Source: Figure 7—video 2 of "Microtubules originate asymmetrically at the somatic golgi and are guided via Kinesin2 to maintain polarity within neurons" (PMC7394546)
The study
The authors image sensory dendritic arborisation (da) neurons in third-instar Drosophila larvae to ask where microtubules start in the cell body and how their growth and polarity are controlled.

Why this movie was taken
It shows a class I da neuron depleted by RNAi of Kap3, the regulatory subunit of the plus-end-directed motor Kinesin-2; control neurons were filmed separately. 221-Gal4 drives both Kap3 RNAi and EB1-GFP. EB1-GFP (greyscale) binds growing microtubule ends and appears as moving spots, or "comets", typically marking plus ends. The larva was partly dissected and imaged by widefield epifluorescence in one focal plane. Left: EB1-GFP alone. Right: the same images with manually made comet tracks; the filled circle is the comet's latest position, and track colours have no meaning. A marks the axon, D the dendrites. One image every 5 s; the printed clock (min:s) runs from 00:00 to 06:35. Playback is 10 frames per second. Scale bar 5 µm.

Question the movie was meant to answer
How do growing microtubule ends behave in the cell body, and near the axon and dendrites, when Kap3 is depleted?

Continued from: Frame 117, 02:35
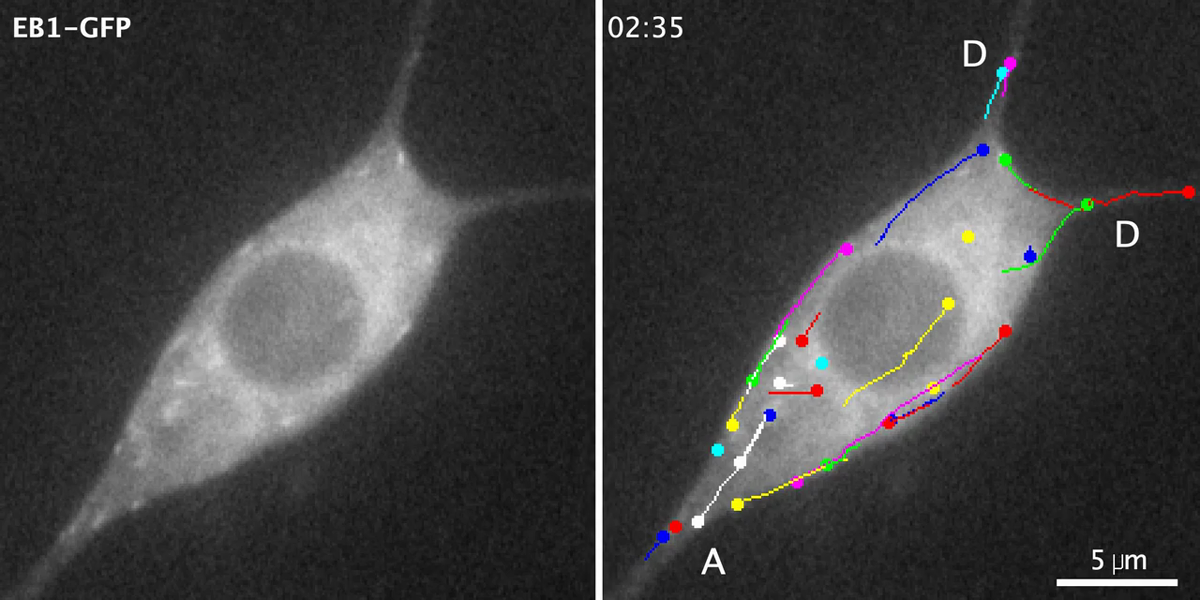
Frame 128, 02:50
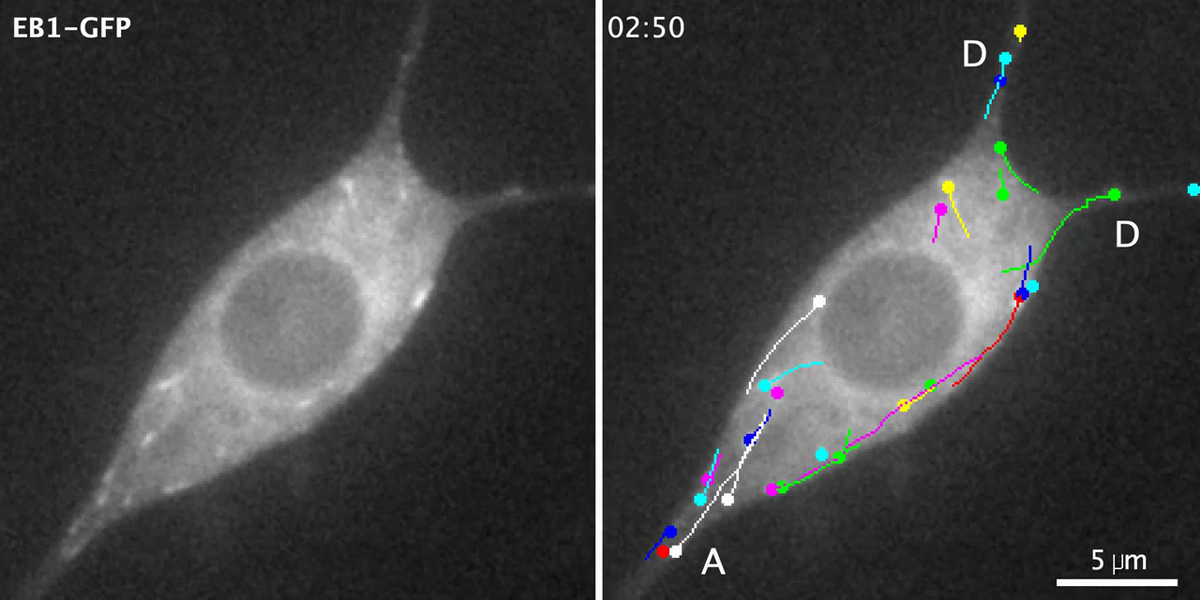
Soma-born microtubules again differ in outcome at the two dendrites. The one at the first mouth grows about 1.2 µm into its dendrite (0.08 µm/s). At the other, the soma end that had reached the base vanishes within 5 s, and the one skirting the edge between the dendrites slows to about 0.5 µm. Another end grows about 1 µm from that base into the soma, yet two more head toward the base at 0.13-0.15 µm/s. Slowing only near the opening suggests a local influence, perhaps crowding or residual guidance, rather than weak polymerisation.

Opposite polarities also meet elsewhere. On the dendritic half of the far cell edge, two ends each advance about 1.6 µm and converge, so their EB1 signals merge into a bright patch; this frame can't show whether they will pass. In the axon, the plus-end-in comet gains only about 0.4 µm, while outward ends pass it and advance 1.2-1.6 µm. Axonal supply thus continues despite local antiparallel growth.

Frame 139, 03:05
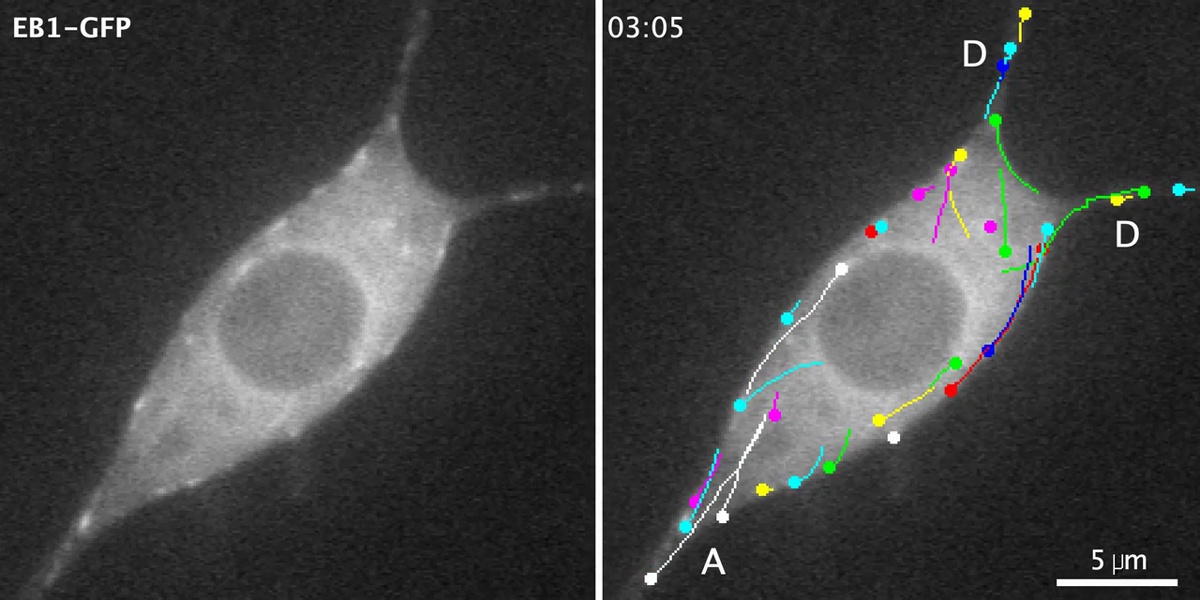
The two ends that had converged on the far cell edge now separate and keep growing, so the meeting did not block either. One runs about 2.8 µm toward the axon (0.19 µm/s), while the opposing end and a third beside it gain about 2.2-2.5 µm toward the dendrites. They probably run on separate microtubules. Nearer the nucleus, two ends grow apart from almost the same point, at about 0.08-0.10 µm/s; a shared nucleation site or chance overlap could explain this.

Plus-end-in growth returns to the dendrite with the recently entered soma-born end. That end gains about 1.2 µm outward, while two others grow roughly 0.6 µm toward the soma. At the other dendrite, the slowed end recovers and reaches the mouth after about 1.2 µm, so its slowing was no lasting barrier; ends inside still edge outward.

In the axon, the plus-end-in comet vanishes after 02:55, while an outward end gains about 1.5 µm.

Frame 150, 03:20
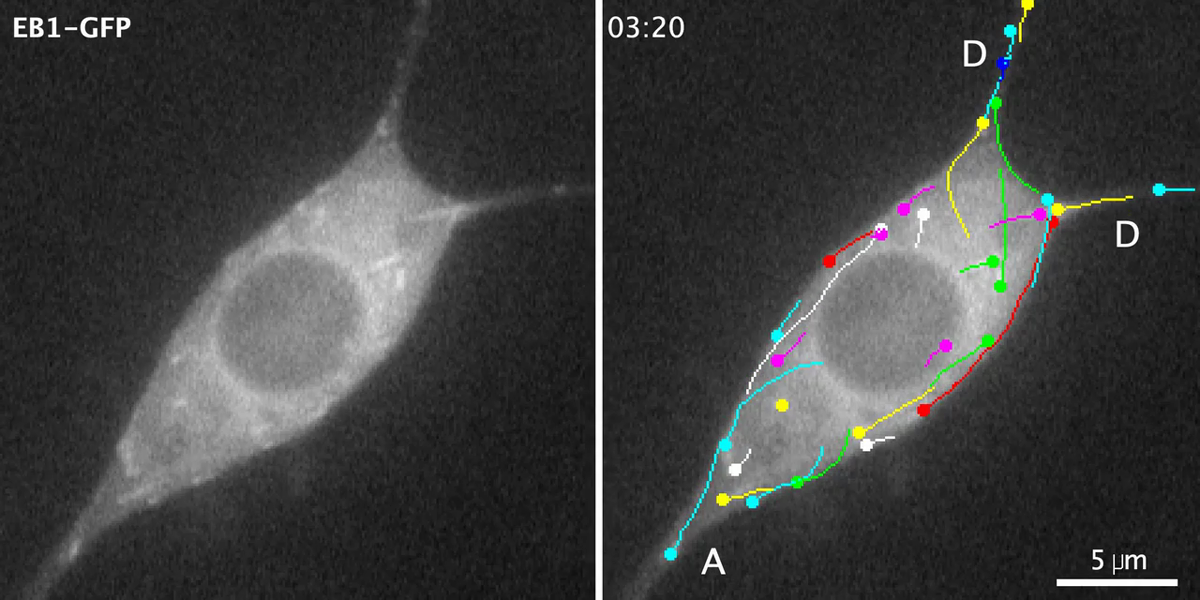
The mouth of one dendrite has become a meeting point for microtubules of opposite polarity. A plus-end-in comet speeds up from about 0.1 to 0.25 µm/s, travels 2.5 µm down the dendrite and reaches the soma, with a second inward end well behind it. Meanwhile three soma ends close on the same opening, one of them crossing the cytoplasm for about 2 µm as a bright EB1 streak. The soma-born end that had entered this dendrite vanishes after 03:10, through catastrophe or focus loss, so normal polarity predominates there for now.

The other dendrite keeps its outward bias: the end that had recovered grows about 0.7 µm inside, and another soma end reaches the mouth after 1.7 µm.

On one cell edge, opposing ends pass side by side and continue for over 2 µm each. The pair that grew apart near the nucleus keeps separating, still compatible with a shared origin. Axonward growth persists at roughly 0.09-0.13 µm/s, so directions, not polymerisation, vary most.

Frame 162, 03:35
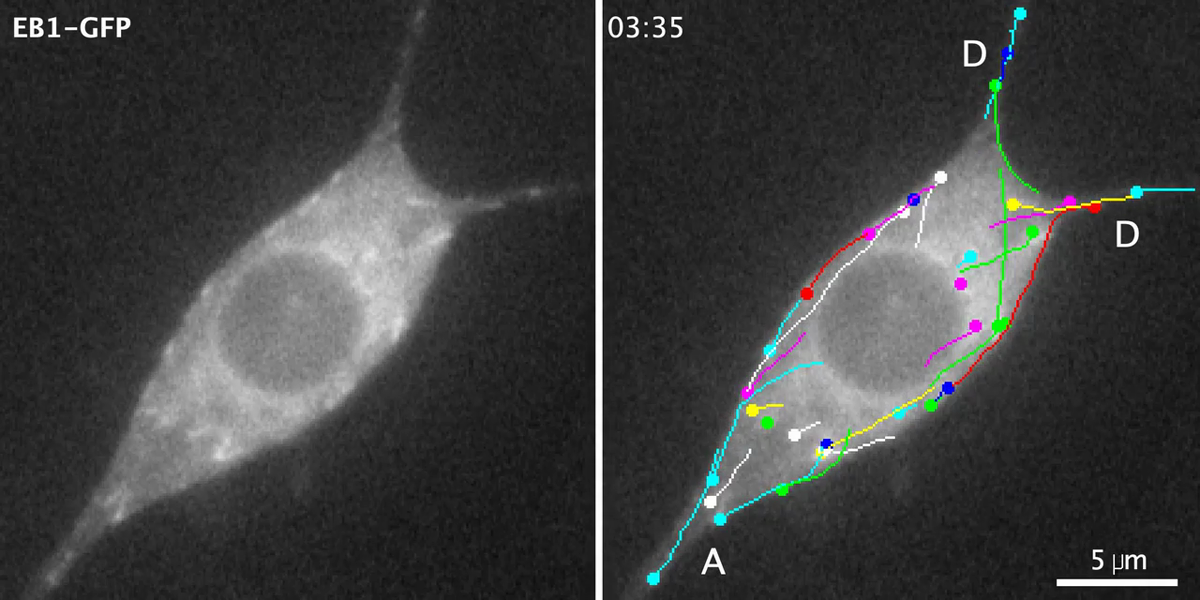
The dendrite where plus ends met now has mixed polarity again, because soma-born microtubules have grown in past an outgoing one. The plus-end-in comet travels about 1.9 µm into the soma (0.12 µm/s). Two of the three soma ends waiting at the mouth enter by about 1.3 and 1.8 µm, and the third vanishes by 03:25. Deeper in the dendrite, a second inward end gains about 1 µm and comes within 2 µm of the leading soma-born end, so outgoing and incoming growth share this opening. The other dendrite still grows mainly outward, though slowly (0.4-0.9 µm), and the soma end that had reached its mouth vanishes after 03:30.

In the soma, the dendrite-directed member of the pair that grew apart converges with an axon-directed end beside the nucleus. A new pair separates along the same edge, through chance overlap or shared origin. Ends near the axon advance about 1.2-1.7 µm, all toward it. The axon thus keeps a stronger directional bias than either dendrite, consistent with a Kap3-dependent dendritic filter, although controls must test that.

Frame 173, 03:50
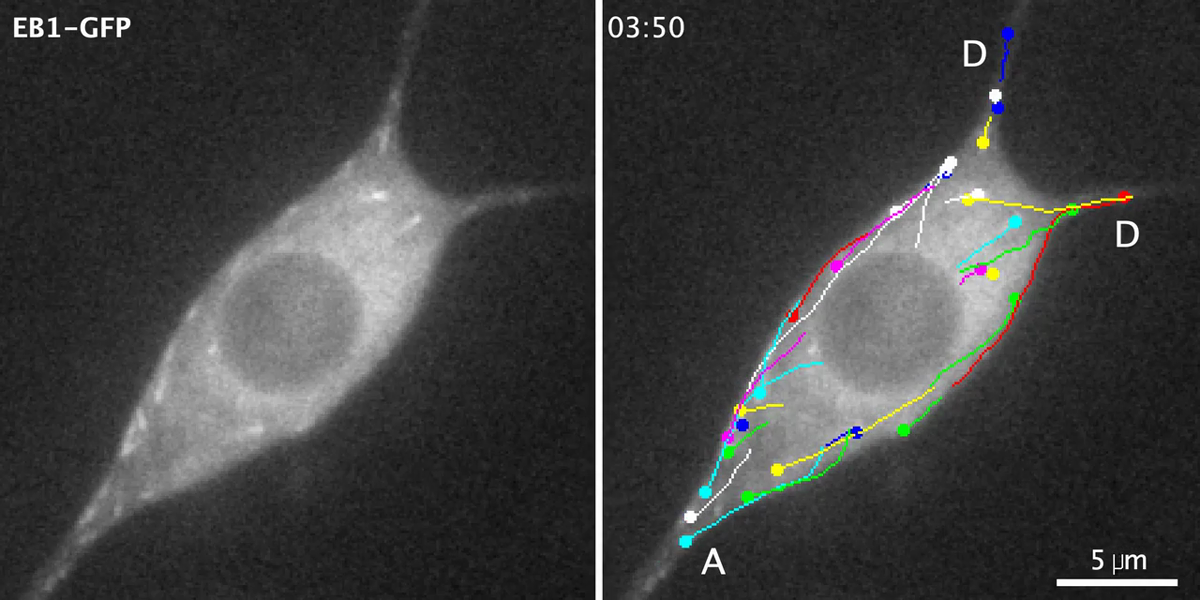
Both dendrites again have mixed polarity, because a plus-end-in microtubule now grows in the dendrite that had been mainly outward. Its end appears near the base and advances about 1 µm toward the soma in 10 s, while a more distal end gains about 0.8 µm outward and two near the base barely move. In the other dendrite, a soma-born end whose track reaches back about 11 µm along the cell edge advances another 1.3 µm. It passes the remaining inward end, which vanishes before reaching the soma.

Supply to that dendrite continues: one soma end grows 1.8 µm to its mouth, while another crosses the cytoplasm for 2.4 µm (0.16 µm/s). Just inside the soma, a newly tracked end heading toward this dendrite passes the earlier plus-end-in comet, and neither stops. Outward entry thus adds to normal-polarity growth rather than replacing it.

At the axon, followed ends still advance outward at roughly 0.04-0.13 µm/s; the most distal leaves the field. Farther back in the axonal half, one end grows 1.3 µm the opposite way.

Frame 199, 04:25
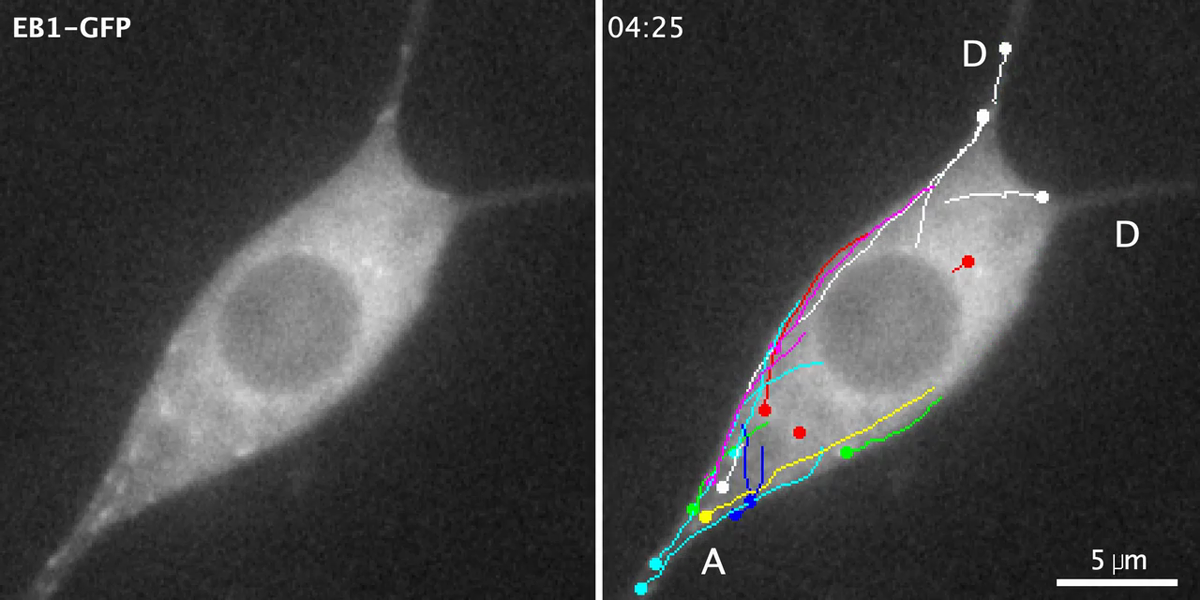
The two ends of the neuron now differ more sharply: growth near the axon is almost uniformly axonward, while one dendrite loses its tracked growing ends. That dendrite's two outward soma-born ends vanish after 04:00, and two soma ends converging on the cell edge below it disappear after 04:20. A third continues about 2.5 µm (0.07 µm/s) to its mouth. EB1 spots thin across the soma too, yet the overall EB1-GFP level and the sharpness of the nuclear edge hold steady, so bleaching or gross defocus is unlikely. Catastrophe, fewer new starts or growth just out of plane could explain the loss.

In the other dendrite, the plus-end-in comet exits into the soma and vanishes after 04:00. The two ends that barely moved earlier prove plus-end-out, gaining roughly 1-2 µm, and a soma end enters the base after 2.3 µm.

Near the axon, ends from both edges advance 2.5-4 µm (0.07-0.12 µm/s). Two side-by-side ends cross its base for about 3 µm to the opposite edge, where one bends axonward, probably deflected by the cortex or guided along existing microtubules.

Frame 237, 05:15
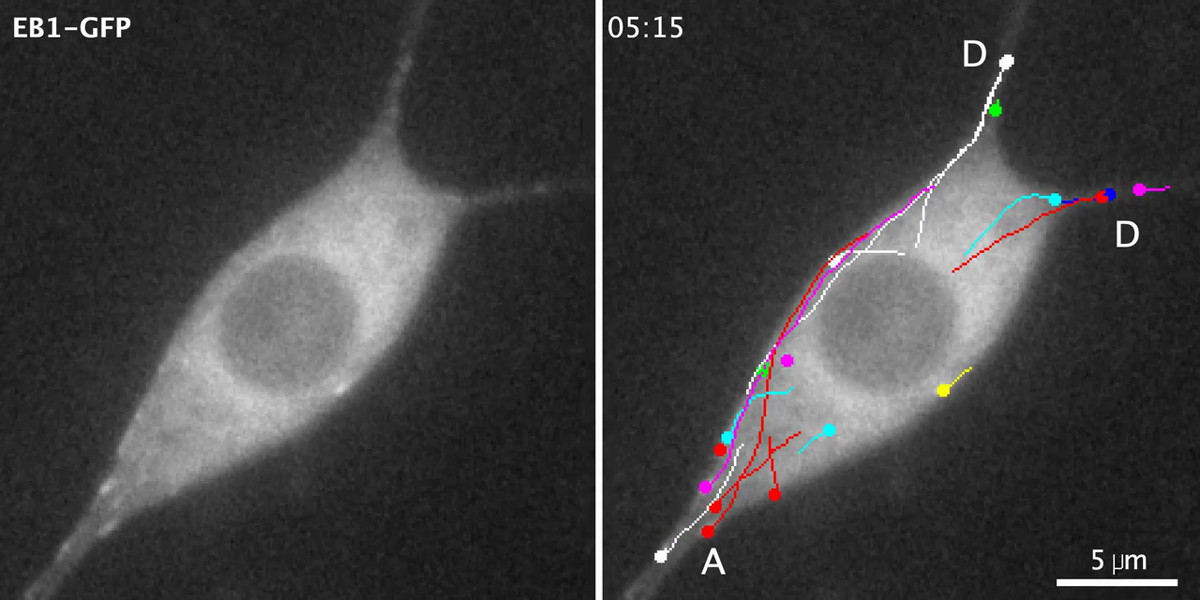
The dendrite that had lost its growing ends regains them, because soma-born microtubules enter again. The end at its mouth creeps on by about 0.7 µm and vanishes after 04:35. From 04:45 a growing end is marked at almost the same spot, perhaps the same microtubule resuming, and advances about 2 µm into the dendrite. Another crosses the cytoplasm as a bright EB1 streak and grows about 6 µm (0.12 µm/s), the last 1-2 µm inside the dendrite, while a third follows to the mouth. Farther out, a plus-end-in comet gains about 1.3 µm toward the soma, so polarity is mixed again. Entry resumes without any change in overall EB1-GFP level, so the gap probably reflected a lull in growth or in visible ends rather than bleaching.

In the other dendrite, a soma-born end advances slowly (about 0.05 µm/s), while a brief inward end gains only about 0.5 µm.

Above the nucleus, an end runs to the cell edge at about 0.12 µm/s, turns axonward and slows to about 0.03 µm/s, perhaps hindered by the cortex. Axonal entry continues at about 0.08 µm/s, although one end in the axonal half grows 1.5 µm the opposite way.

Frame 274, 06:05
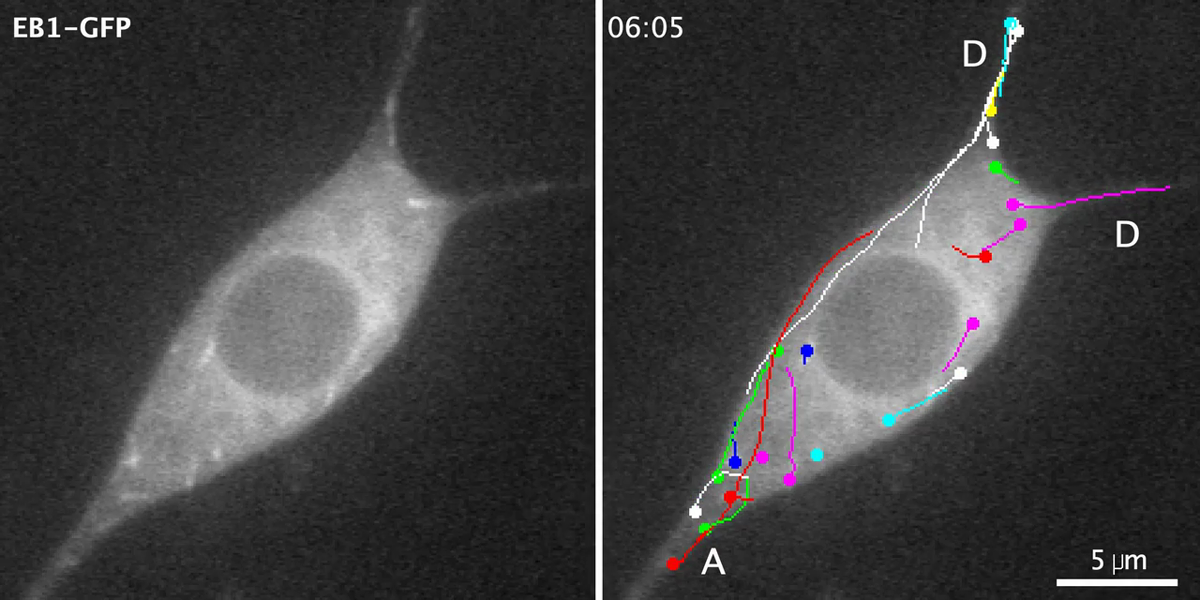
Plus-end-in growth now dominates in the dendrite that soma-born microtubules had re-entered. Its inward comet passes outward-growing ends, then speeds up from about 0.05 to 0.16 µm/s after 05:40 and exits as a bright EB1 streak. The outward ends vanish between 05:30 and 05:55, including two soma-born ones that gained about 1.4 and 1.6 µm, so entry did not give sustained growth here. Another soma end is already heading for the opening.

The other dendrite stays mixed: one end gains about 3 µm outward, others grow inward by 1-1.7 µm, and the slow soma-born end creeps outward at about 0.03 µm/s.

Near the axon, two ends diverge from almost the same point, through a shared origin or chance, reach opposite cell edges and both turn axonward. This supports cortical deflection or guidance along existing microtubules. Axonal supply continues at 0.08-0.09 µm/s, while one end in the axonal half runs about 4 µm toward the dendrites. Local axonward guidance thus appears to persist despite soma-wide mixed polarity.

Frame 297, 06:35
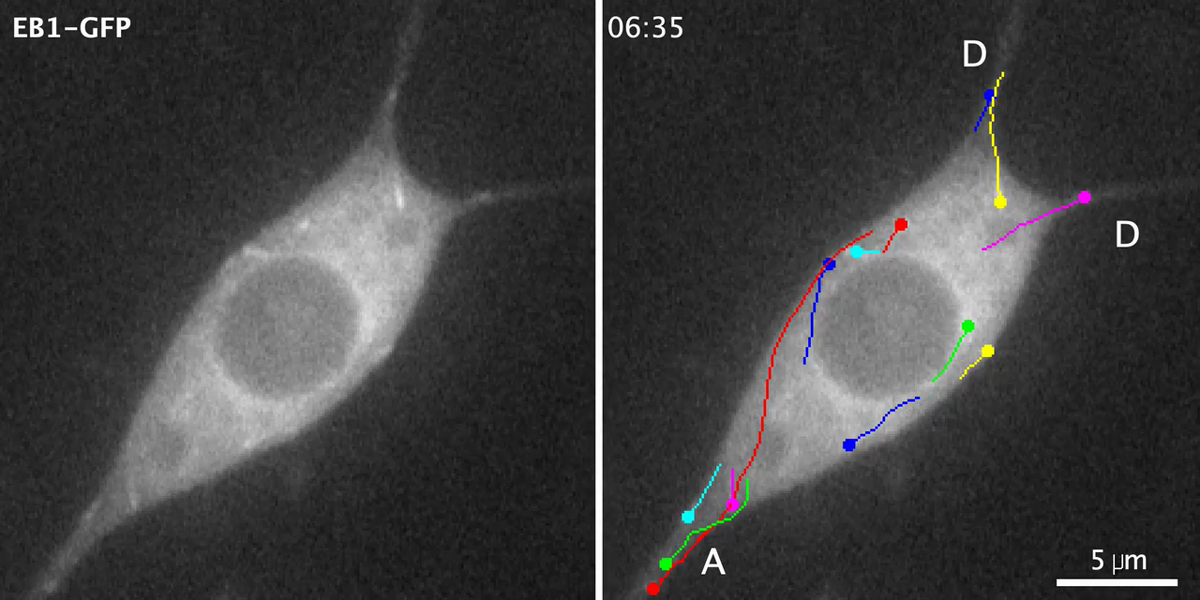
The movie ends with both dendrites still mixed and the axonal side still biased outward. The soma-born end that was heading for one dendrite grows 2.9 µm (0.10 µm/s) and enters, while the plus-end-in comet that had left it runs 2.7 µm into the soma before vanishing. In the other dendrite, two inward ends reach the soma; the later one speeds up from about 0.05 to 0.17 µm/s, passing an outward end that gains 1.6 µm. Faster growth on leaving a dendrite has recurred, perhaps because the soma is less crowded.

Near the axon, every end that advances clearly runs axonward, at 0.05-0.15 µm/s. Around the nucleus growth goes both ways, and two pairs separate from nearby points, through shared origins or chance. Several tracks stop together after 06:25, more likely focus or tracking than synchronized catastrophe.

Kap3-depleted microtubules thus polymerise well and repeatedly enter dendrites, consistent with weakened guidance; only controls can show how much Kap3 normally prevents.

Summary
The neuron's soma supplies growing microtubule plus ends, marked by EB1-GFP, to an axon and two dendrites. In other work, fly axonal microtubules are plus-end-out and over 90% of dendritic ones minus-end-out, and Kap3 ties Kinesin-2 to growing ends through APC and EB1 [PMC5940173]. In this Kap3 RNAi cell, polymerisation stays vigorous, commonly 0.05-0.2 µm/s. From 00:10 most ends near the axon run into it; brief inward axonal growth appears around 00:45-01:15 and 02:05-02:55. Soma-born ends cross into one dendrite by 00:35 and the other by 00:55, and entry recurs at 01:25-01:40, 02:35-02:50, 03:35, 05:15 and 06:35, about a dozen entries in all. Others vanish at the mouth, as at 02:50, or soon after entry. Plus-end-in growth persists in both dendrites, notably at 01:40, 02:10, 03:20 and 06:05, so they end mixed rather than reversed. Opposing ends often pass along the soma edges and probably use separate microtubules. Tracked ends roughly halve between 03:30 and 04:20, then partly recover; overall EB1-GFP level and the nuclear edge hold steady, so bleaching or gross defocus is an unlikely cause.

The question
The movie answers the descriptive question well for one cell. With Kap3 depleted, soma ends grow in both directions, ends near the axon mostly enter it, and ends reaching dendrites can enter, pause or disappear. Dendritic entry shows best at 00:35 and 00:55, 02:35 and 03:35, and 06:35; axonward bias is visible at 00:55, 03:35 and 06:35. In the study's separate control movie, of one cell over about 5 min, dendritic ends followed for more than about 0.5 µm all grew toward the soma, and no soma-born end grew on into a dendrite. The study's movie of a neuron depleted of the motor subunit Klp64D again shows growth both ways in dendrites. Other work reports mixed dendritic polarity after Kap3 RNAi in a class I neuron [PMC5940173]. Together these fit weakened exclusion from dendrites with axonal entry largely spared. One cell per condition, one focal plane, manual tracks and unknown depletion still limit the causal claim; entry per approaching end must be compared across many cells.

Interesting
1. Plus-end-in comets usually speed up on leaving dendrites (about 02:00, 03:20, 05:45 and 06:20, from below 0.1 to roughly 0.15-0.25 µm/s). The soma may be less crowded or favour faster growth, or the dendrites may tilt out of the focal plane and make growth there look slower. Confidence is moderate. Volumetric imaging could relate true speed to distance from the mouth in many cells, with and without Kap3.

2. Pairs of ends separate from nearly the same point (03:05, 03:35, 06:05, 06:35). These could be shared nucleation sites, perhaps on Golgi, or chance overlaps. Confidence is low. Co-imaging γ-tubulin and Golgi markers, and comparing origins with randomised ones, would test this.

3. Ends reaching the cell edge near the axon turn axonward (04:25, 05:15, 06:05). Cortical deflection or existing microtubules might preserve axonal bias despite Kap3 loss. The turns are fairly clear; their cause isn't. Co-imaging stable microtubules and severing them locally by laser could separate the two.

